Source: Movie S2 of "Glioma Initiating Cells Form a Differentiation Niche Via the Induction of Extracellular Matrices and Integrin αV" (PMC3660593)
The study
The authors established clones of glioma initiating cells (GICs) from tumours of malignant glioma patients. The clones are kept as floating spheres in neural stem cell medium, and serum is used as a standard way to induce differentiation. They test whether particular integrins, cell-surface receptors for extracellular matrix, matter for how the spheres respond to serum.

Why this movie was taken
It is one of six matching movies of serum-stimulated spheres, each with a different antibody or peptide (Movie S1 is the control IgG). Here the spheres were pre-treated for 30 min with a blocking antibody against integrin α2, then seeded on a non-coated dish in medium with 10% fetal calf serum. Single panel, greyscale transmitted light, no fluorescent marker. The printed clock, read as h:min:s, runs from 00:00:00 to 21:59:35 over 75 frames, about 18 min apart if evenly spaced. Which GIC clone is shown and the scale are not stated.

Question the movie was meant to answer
How do the shape, attachment and movement of serum-stimulated GIC spheres behave when integrin α2 is targeted by a blocking antibody?

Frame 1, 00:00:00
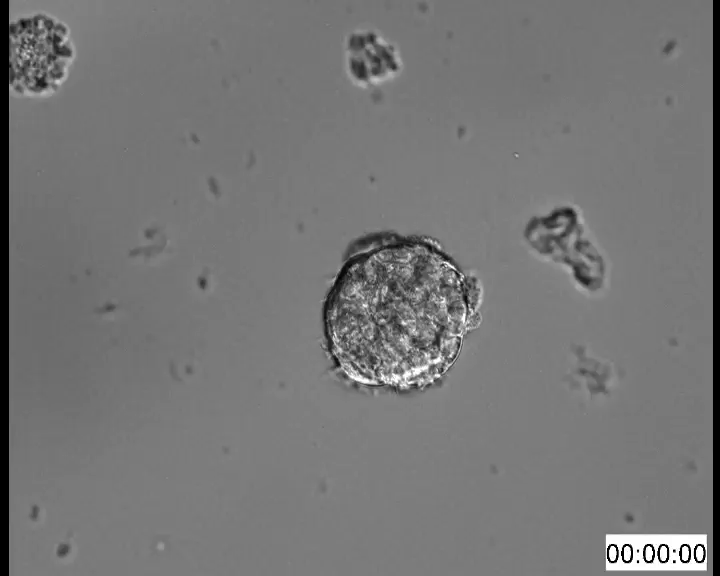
The glioma initiating cells are growing as a floating sphere, a compact tissue in which cells hold mainly to one another, with matrix they secrete themselves probably helping. In stem cell medium they have little reason to grip the dish. Serum pushes them toward differentiation and also brings adhesive proteins such as fibronectin and vitronectin, which can coat bare plastic. Cells at the sphere's base could then engage this layer through integrins, link it to actin, spread and crawl outward. Integrin α2 pairs with β1 and is known elsewhere mainly as a collagen receptor that can also bind laminin. Blocking it asks whether this receptor is needed for attachment and outgrowth, or whether receptors left free, such as fibronectin- or vitronectin-binding integrins, are enough.

At the start of recording the main sphere is still cohesive: its cells are tightly packed within a nearly circular, sharply defined border, as expected when cell–cell adhesion and surface tension dominate. A few small cell groups and short, ragged projections cling to its rim, but no cells have fanned out onto the dish. Smaller, looser clusters lie nearby, some out of focus and so probably at other heights. One still frame cannot show whether the sphere has already attached.

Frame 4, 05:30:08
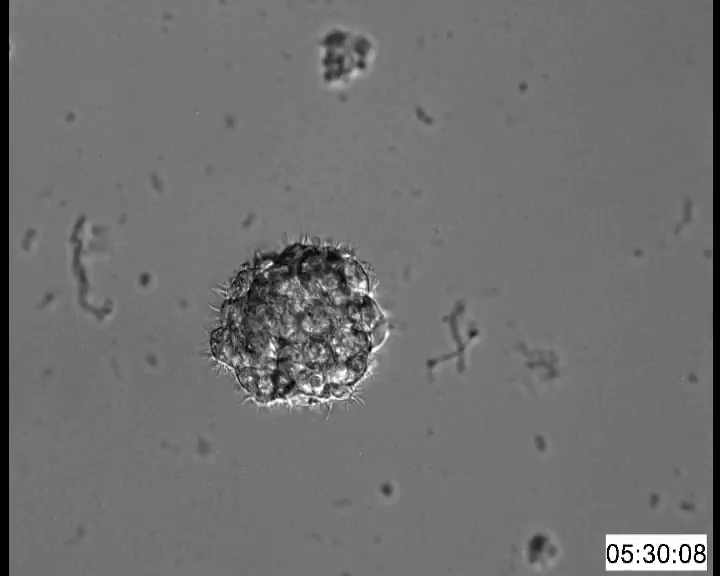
The sphere's cells respond to serum by becoming protrusive and less tightly compacted, but they have not converted this into outgrowth onto the dish. By about two hours the round sphere has become lobed and short spikes have appeared. It then rounds up again, and by 5.5 h individual cells bulge from an uneven surface and the rim bristles with fine projections, probably actin-filled filopodia. Retraction fibres are less likely, because no spread edge was seen pulling back. The bulging suggests weaker cell–cell tension or stronger contraction within each cell, and the slightly wider outline could reflect loosening or early flattening.

The sphere also shifts back and forth relative to settled debris, even after allowing for a jump of the whole field, so it is probably not firmly anchored for much of this time. Integrin α2 blockade therefore leaves protrusion possible, while stable adhesion and spreading remain absent so far. The control IgG sphere is likewise round, bristling, mobile and without outgrowth at 5.5 h, so this lag is probably normal for serum-stimulated spheres rather than an effect of the antibody.

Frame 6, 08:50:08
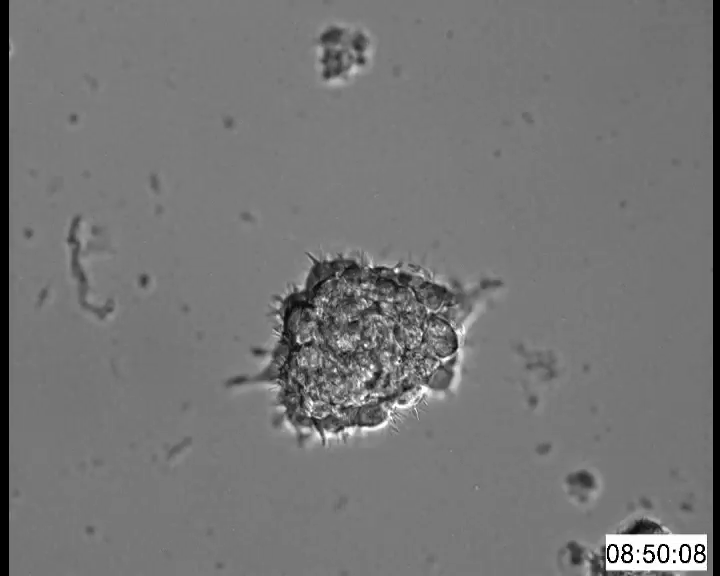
The sphere's cells are now moving from bristling in place to making first extended contacts, probably with the serum-coated dish. By 7 h the rim carries short spikes and a dark bulge; by 8.8 h, elongated processes project from opposite flanks, and darker, smoother cells protrude at the edge. Such processes probably need bundled actin and perhaps microtubules, with integrins other than α2 holding the tips, although adhesion itself is not visible. A loose fragment lay near the longer process beyond the leading flank, so part of that one may be debris.

The sphere's outline becomes angular and its central cells bulge less, suggesting early flattening or tension between attachment points. It also shifts by almost half its diameter in one direction past fixed debris. Traction could contribute, but much of the shift precedes the long processes, and a nearby cluster also moves, so passive drift remains possible. α2 blockade has not prevented process extension, but broad outgrowth is still absent.

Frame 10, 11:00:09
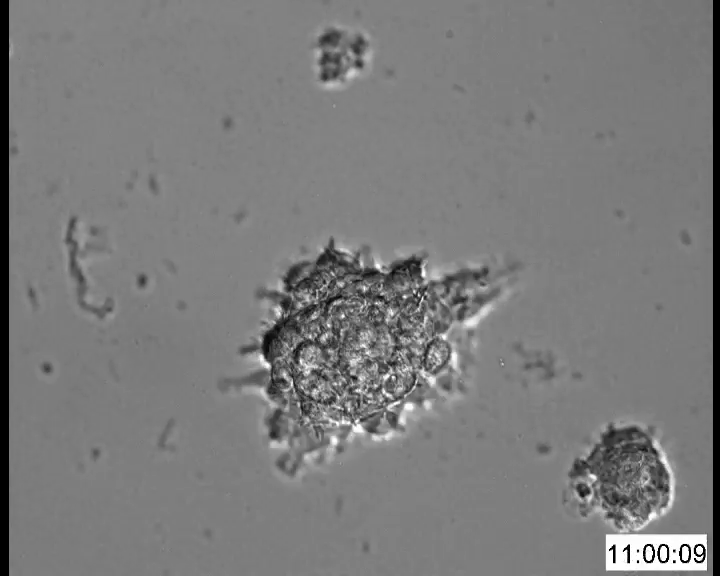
The sphere has changed from reaching out to anchoring: cells at its base are now spreading outward beneath a still compact mass. By 10.5 h the process on one flank has broadened into a wedge of elongated cells, which argues against it being mainly debris. A ragged skirt has also emerged along the opposite lower edge, and it extends a little further by 11 h. These cells lie out of focus relative to the bulging upper cells, as expected if they are at the dish surface.

The thin process on the other flank has kept its tip in nearly the same place since 8.8 h, and the sphere barely moves past fixed debris, so adhesion now probably outweighs drift. Serum-derived fibronectin or vitronectin, bound by integrins other than α2, could provide the grip, with actin-driven protrusion advancing the edge. α2 blockade therefore does not prevent early outgrowth here, and nothing suggests that it slows it: at the same clock time the control IgG sphere has only a short skirt and no comparable wedge. A smaller sphere has moved closer but stays round, so attachment timing differs between spheres.

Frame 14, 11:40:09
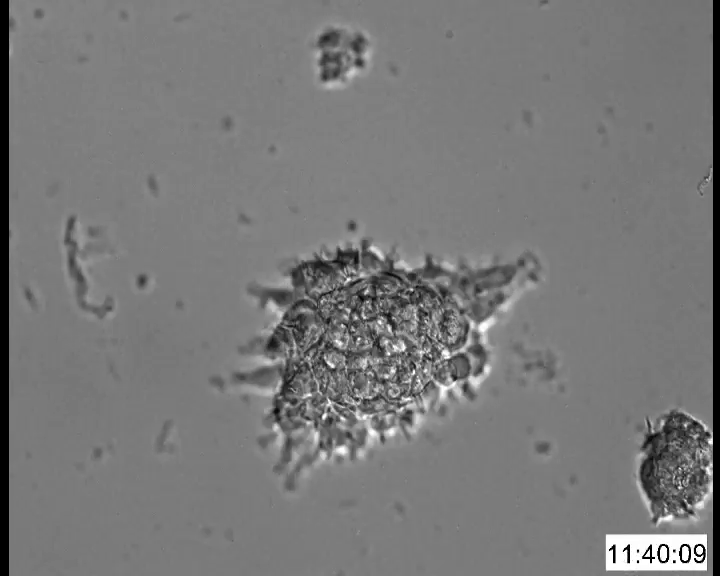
The main sphere is strengthening its hold on the dish while its upper cells remain packed as a mound. Over 40 minutes the wedge of elongated cells persists and its tip creeps outward, ending in a small, irregular expansion that may be a probing growth front. The opposite flank, which had one prominent process, now has several tapered ones, and the skirt along the lower edge advances slightly. This slow gain at several places suggests actin-driven protrusion held by new integrin adhesions, rather than one cell pulling free.

The mound shifts modestly toward the wedge while processes on the opposite flank stay extended, so cells may be pulling on, or rearranging over, an anchored base. The smaller sphere offers a useful contrast: it moves away, mostly within one ten-minute step, and its attached clump swings around its edge, as if rolling. It bristles too, so protrusions alone do not secure attachment. With α2 blocked, outgrowth continues but is still local.

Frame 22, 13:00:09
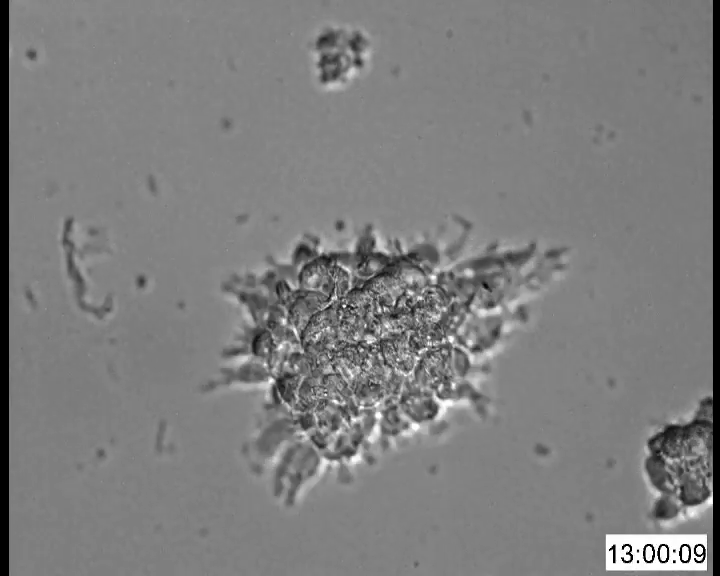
The sphere's basal outgrowth is turning into recognisable cells leaving the mass. Along the lower edge, what were thin, ragged processes are now at least two broader, elongated cells lying flat beside the mound. This suggests that cell bodies are following the protrusions out, probably by actomyosin contraction against adhesions at their tips. The wedge also advances gradually and ends in several separate tapered processes, as if its cells are beginning to lead individually. On the opposite flank, the longest process holds its reach, consistent with a lasting anchor.

The upper cells change arrangement from one frame to the next, and more rounded cells now ring a smaller, still compact core. Cell–cell cohesion is probably loosening, letting cells feed into the basal layer, though changes in focus could exaggerate this. The smaller sphere becomes lobed and keeps shifting without clear spreading. With α2 blocked, outgrowth on the main sphere thus continues on several sides, but no cell has clearly detached.

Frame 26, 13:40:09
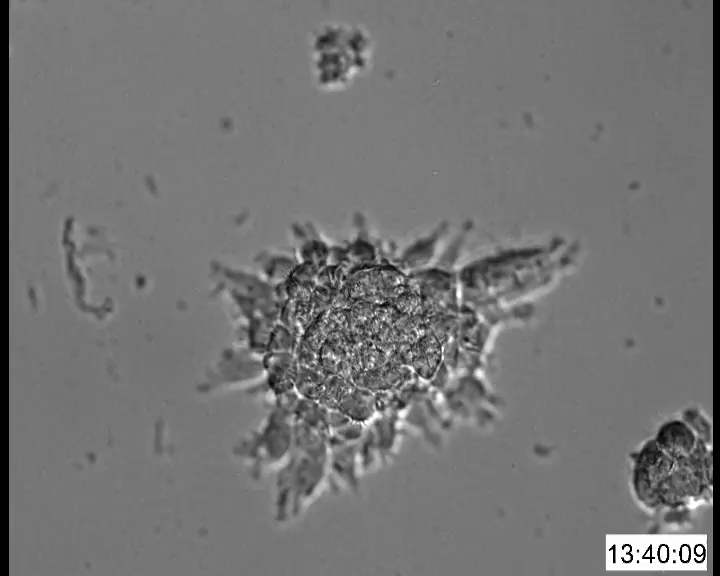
The sphere's cells are passing from a few local outgrowths to a basal layer around most of the mound, as cells probably move out of the pile onto the dish. The wedge, several separate processes at 13 h, consolidates by 13.5 h into one or a few long, spindle-shaped cells. They stay joined to the mass, and their tips gain only a little ground, so the main change is probably cell bodies moving in behind already anchored fronts. On the opposite flank, a thin process broadens into a flat fan, suggesting a wider adhesive front, and short tapered cells emerge on the remaining sides.

The mound keeps its lower reach until about 13.3 h, then draws back and rounds up, exposing flat cells beneath. Cohesion among the upper cells probably pulls them together while basal cells hold, though focus may contribute. The smaller sphere still shifts without spreading. Under α2 blockade, outgrowth is now nearly all round, but no cell has clearly detached.

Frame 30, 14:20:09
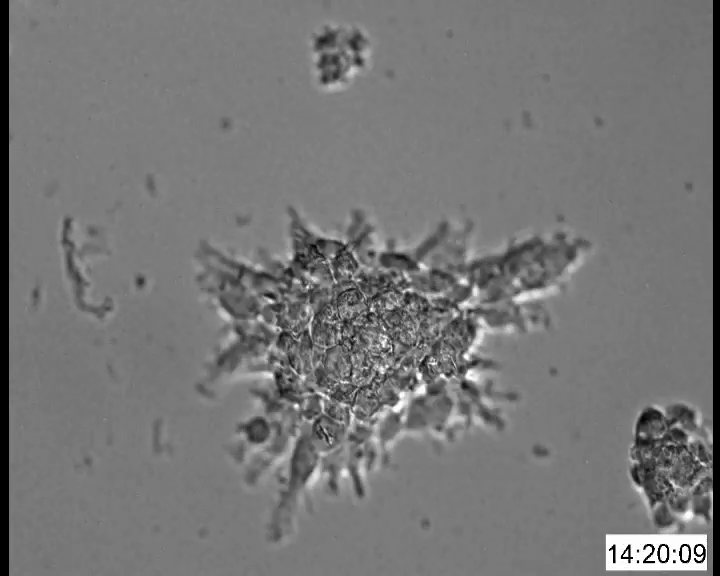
The basal cells are becoming separate, polarised migrating cells while the mound starts to flatten over them. In the wedge, the thick cell body shifts outward behind a tip that gains less ground, and a second cell lengthens beside it. This fits actomyosin pulling each body toward adhesions already made at the front. Along the lower edge, a broad outgrowth narrows within about 20 minutes into one long spindle cell, which keeps reaching outward, its base still joined to the mass.

The mound changes from round to angular and widens toward the wedge, so spreading cells may now be stretching it as its cohesion weakens. This makes the earlier rounding-up look temporary. Beside the spindle cell, a compact round cell appears by 14:10 and persists; it could be a flat cell rounding for division, losing its grip or dying, or one dropped from the mound.

The smaller sphere's cells bulge and rearrange without spreading. α2 blockade therefore permits polarised outward movement here, though no spread cell has clearly broken free.

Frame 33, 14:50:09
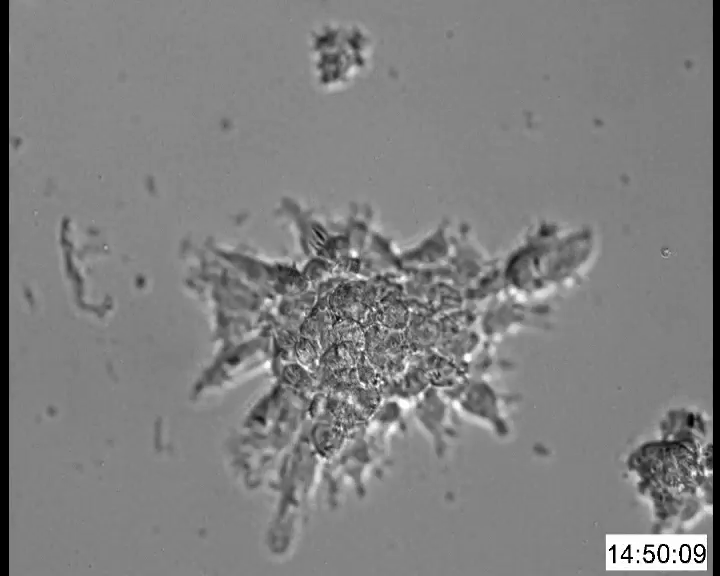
The basal cells are resolving into individual leaders, each pulling its body away from the mound while a tether holds it back. In the wedge, the outermost cell gathers into a thick, blunt body near the tip, which barely advances, and the link behind narrows to a neck. Rear contraction against a firm front adhesion would explain this, though partial rounding is also possible. On the lower side nearest the wedge, ragged processes resolve by 14:40 into a single tapered cell that then holds its shape. The long spindle cell and the opposite fan still creep outward.

The compact round cell beside the spindle cell loses its outline by 14:30, and broader, flatter cells occupy its place by 14:40. It probably respread or was overrun, making death less likely; no division is visible.

The mound's upper cells bulge and regroup, extending toward the spindle cell by 14:50, so they remain mobile. The smaller sphere changes shape without spreading. With α2 blocked, cells still polarise and pull outward, but none has clearly detached.

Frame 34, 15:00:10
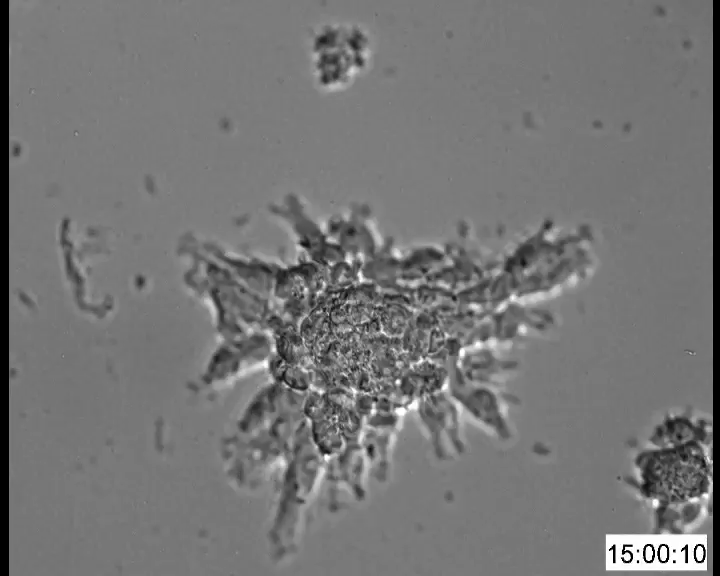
The basal cells are cycling between contraction and spreading rather than steadily pulling free. In ten minutes, the thick, blunt body at the end of the wedge gives way to slender, tapered cells running continuously back to the mound, while the tips stay in nearly the same place. The narrow neck seen at 14:50 was therefore probably a reversible contraction or partial rounding, not a step toward detachment; a cell moving back along its neighbours could look similar. Adhesions at the tips apparently held throughout.

Elsewhere, turnover is local. On the upper side, a pointed process withdraws and its cells now lie along the edge, whereas a lower outgrowth resolves into two prongs. The long spindle cell holds its reach. The mound's border draws in slightly on the wedge side and its cells look more tightly packed, so cohesion still opposes dispersal, though focus may contribute.

The smaller sphere rearranges without clear spreading. With α2 blocked, anchorage survives rapid changes in cell shape.

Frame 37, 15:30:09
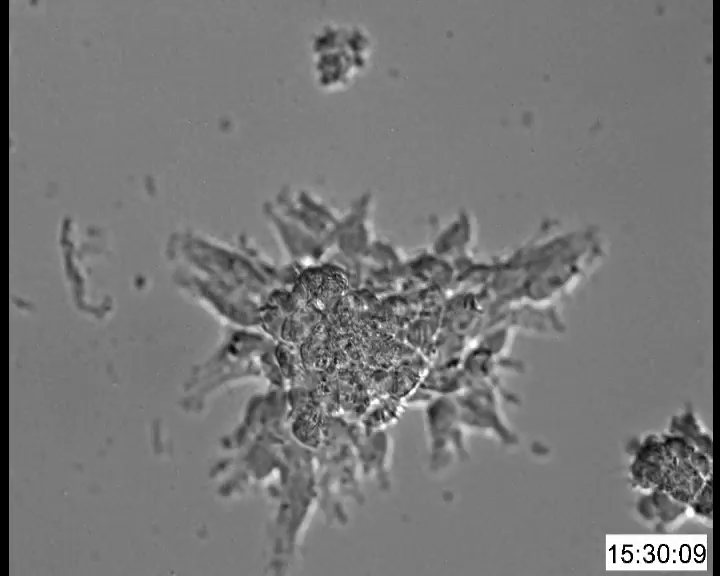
The basal cells are filling in the gap on the sphere's upper side, so the contraction seen at 15:00 was local and brief. By 15:20 the thin processes there have become two broad, tapered, flat cells, and a third emerges nearer the wedge, standing out clearly by 15:30. This order suggests that protrusions grip first, then cell bodies spread in behind them, probably through actin polymerisation and new integrin adhesions. Established fronts gain less: the wedge and opposite flank creep outward, and the long spindle cell lengthens slightly. The wedge cells also look broader and flatter.

The upper cells keep regrouping into rounded lobes, and the mound's border facing the lower wedge side becomes straighter by 15:30. Tension between cohering upper cells and anchored basal cells could explain that edge, though focus may contribute.

The smaller sphere turns and changes its bulges without spreading. With α2 blocked, new cells are still recruited into the outgrowth, but none has clearly detached.

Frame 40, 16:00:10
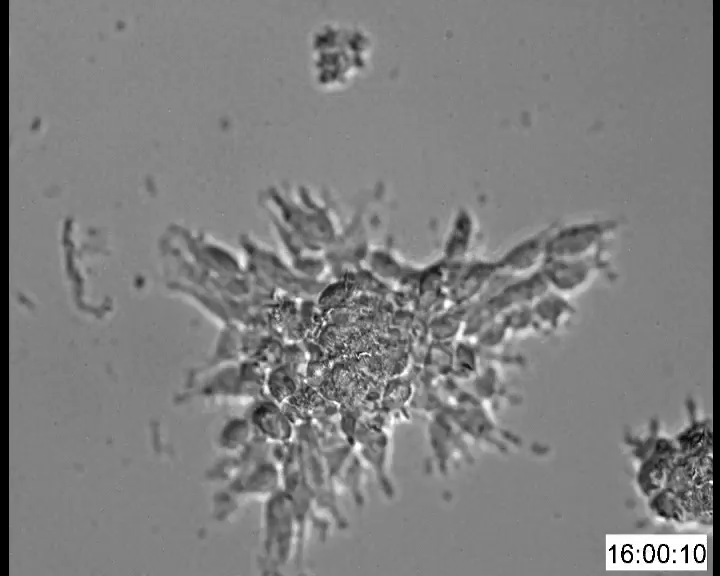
The mound is giving up cells to the basal layer, and its outgrowths are becoming files of cells rather than isolated leaders. In the wedge, a fairly continuous sheet resolves by 15:50 into oval cell bodies lined up in two or three rows, and its tip advances slightly by 16:00. Followers probably move along the leaders, using both neighbour contacts and dish adhesions, though a focus shift toward the dish could sharpen their borders. A distinct cell body also appears well out along the lower outgrowth.

The compact core shrinks as separate rounded cells emerge around it, and the straight border seen at 15:30 is gone by 15:40, so any tension there was short-lived. On the upper side, one of the two newly spread cells thins to faint processes while its neighbour stays broad. The faint tips still reach as far as before, so the foothold probably survives as the cell body draws back or leaves focus.

The smaller sphere grows longer spikes without clear spreading. With α2 blocked, dispersal proceeds, but cells remain connected.

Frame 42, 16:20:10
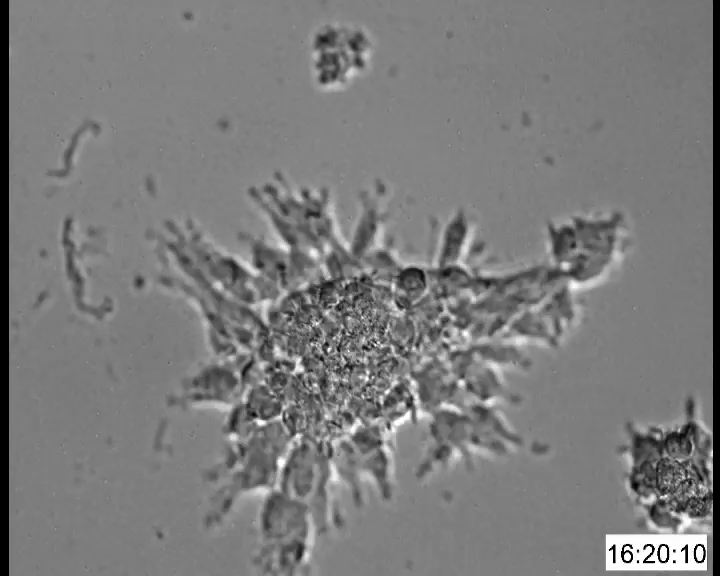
The wedge's outermost cells are gathering into a bulky body at the front while staying tethered to the file behind. By 16:10 the slender tip has become a broad, angular, spiky body, and by 16:20 only a narrow neck joins this one cell or small group to the tapered followers. The front keeps creeping outward at roughly its earlier pace, so contraction behind a firm adhesion is more likely than a burst of migration; the similar neck at 14:50 proved reversible.

The rounded cells around the core are drawn back into a wider, more continuous mound, with a smooth upper border running into the wedge. Tension from anchored cells may shape that edge, though focus could contribute. A strongly rounded cell persists at the rim; it may be entering mitosis, but no division is visible. The lower outgrowth resolves into a short chain of bulkier cells.

On the upper side, the process that had thinned broadens again, which fits a foothold that was never lost. The smaller sphere becomes angular between spikes that hold their positions, perhaps an early sign of anchoring despite α2 blockade.

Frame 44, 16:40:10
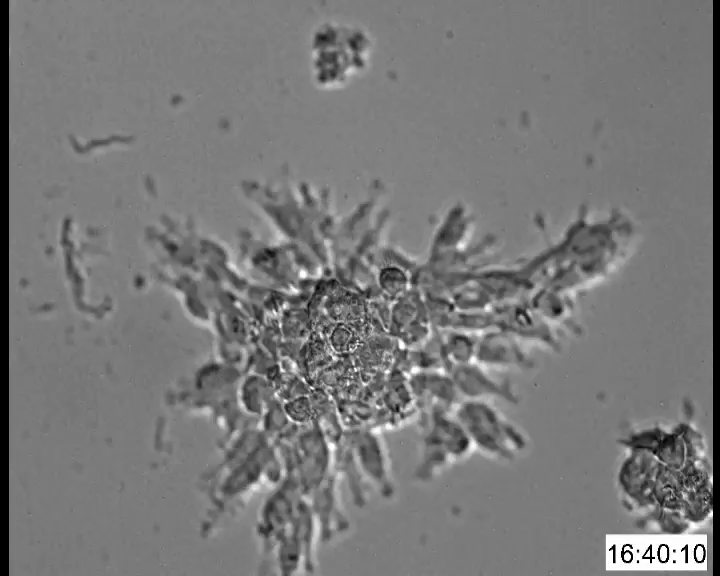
The wedge's outermost cells have again re-extended instead of breaking away. The narrow neck lengthens by 16:30, and by 16:40 a thick, smooth arm runs from the followers to a tip that has crept a little further out. Contraction and respreading behind a lasting front adhesion fit this, perhaps with followers moving into the neck.

The mound loosens again: its continuous, granular surface gives way to distinct rounded cells around a smaller core, though focus may sharpen their borders. Cohesion therefore seems to fluctuate while cells reach the base. The lower chain rearranges into slender, side-by-side cells, and the neighbouring fan resolves into two tapered bodies.

The strongly rounded rim cell persists without visible division; fine fibres on its outer side may be retraction fibres. The smaller sphere loses several spikes and becomes lobed, yet one spike has kept its tip in nearly the same place since about 15:50 while the body behind it rearranges. That is how a first adhesive tether would behave, so anchoring has probably begun there. With α2 blocked, attachments endure while cell shapes cycle.

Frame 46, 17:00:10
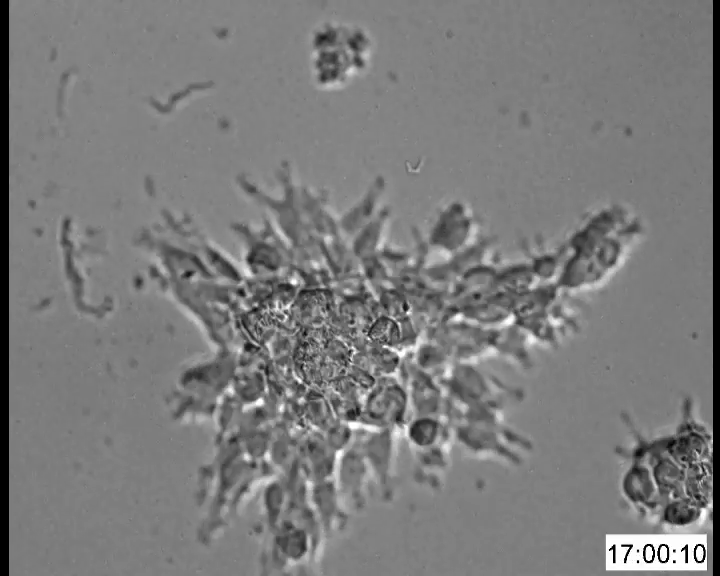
Some spread cells are now rounding up in place while their neighbours stay flat. Beside the lower wedge side, the inner of the two tapered bodies shortens by 16:50 and is a compact sphere by 17:00, with ragged extensions still beyond it. Mitotic rounding is plausible, with retraction fibres marking old adhesions, but strong contraction or early death would look similar; no division is visible. The end of the lower chain also becomes a compact, dark body.

The earlier rounded rim cell probably moves inward over the mound and becomes angular, weakening the case for mitosis. The upper cells occupy a broader area with a less distinct border, consistent with continued flattening, while forked processes lengthen on the upper side. The wedge's smooth arm narrows again to a small link while its tip holds, another contraction cycle without detachment.

The smaller sphere regrows a second long spike, while the persistent one holds its position as loose material drifts past, suggesting a tether. With α2 blocked, anchorage still outlasts changes in cell shape.

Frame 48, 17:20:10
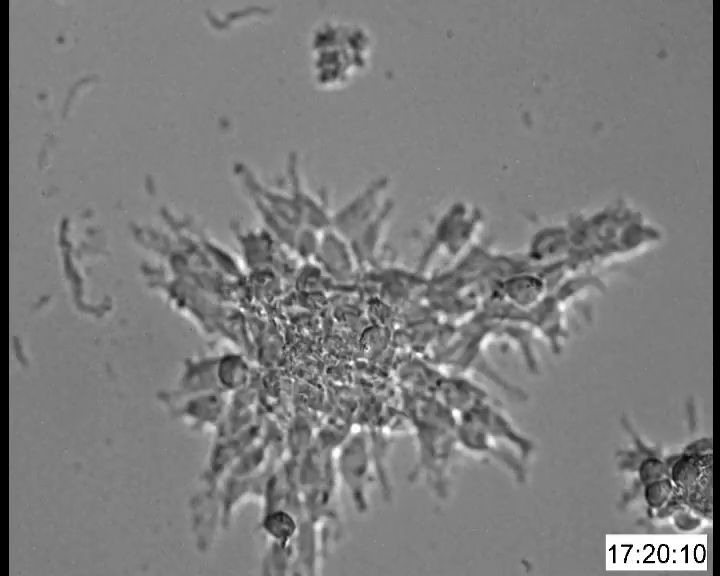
The basal cells' rounding is often brief and reversible. The compact sphere beside the lower wedge side is gone by 17:10, and flat, tapered cells fill its place by 17:20. With no daughter pair visible, respreading onto old adhesions, or moving under neighbours, now fits better than the mitosis I suggested. The rounded cell at the end of the lower chain persists and draws slightly inward, and another rounds up on the opposite flank; division, contraction or death remains possible for both.

The wedge's narrow link fills in again. By 17:20 several cell bodies line a continuous arm whose tip has advanced, so followers probably move up behind the gripping front. The mound's rounded cells give way to a flatter, granular centre that merges with the basal layer, suggesting further loss of height, though focus may contribute.

In the smaller sphere, the body shifts away while two spikes keep their tips in place as loose debris drifts past, strengthening the case for tethering. With α2 blocked, it too is probably anchoring, but much later.

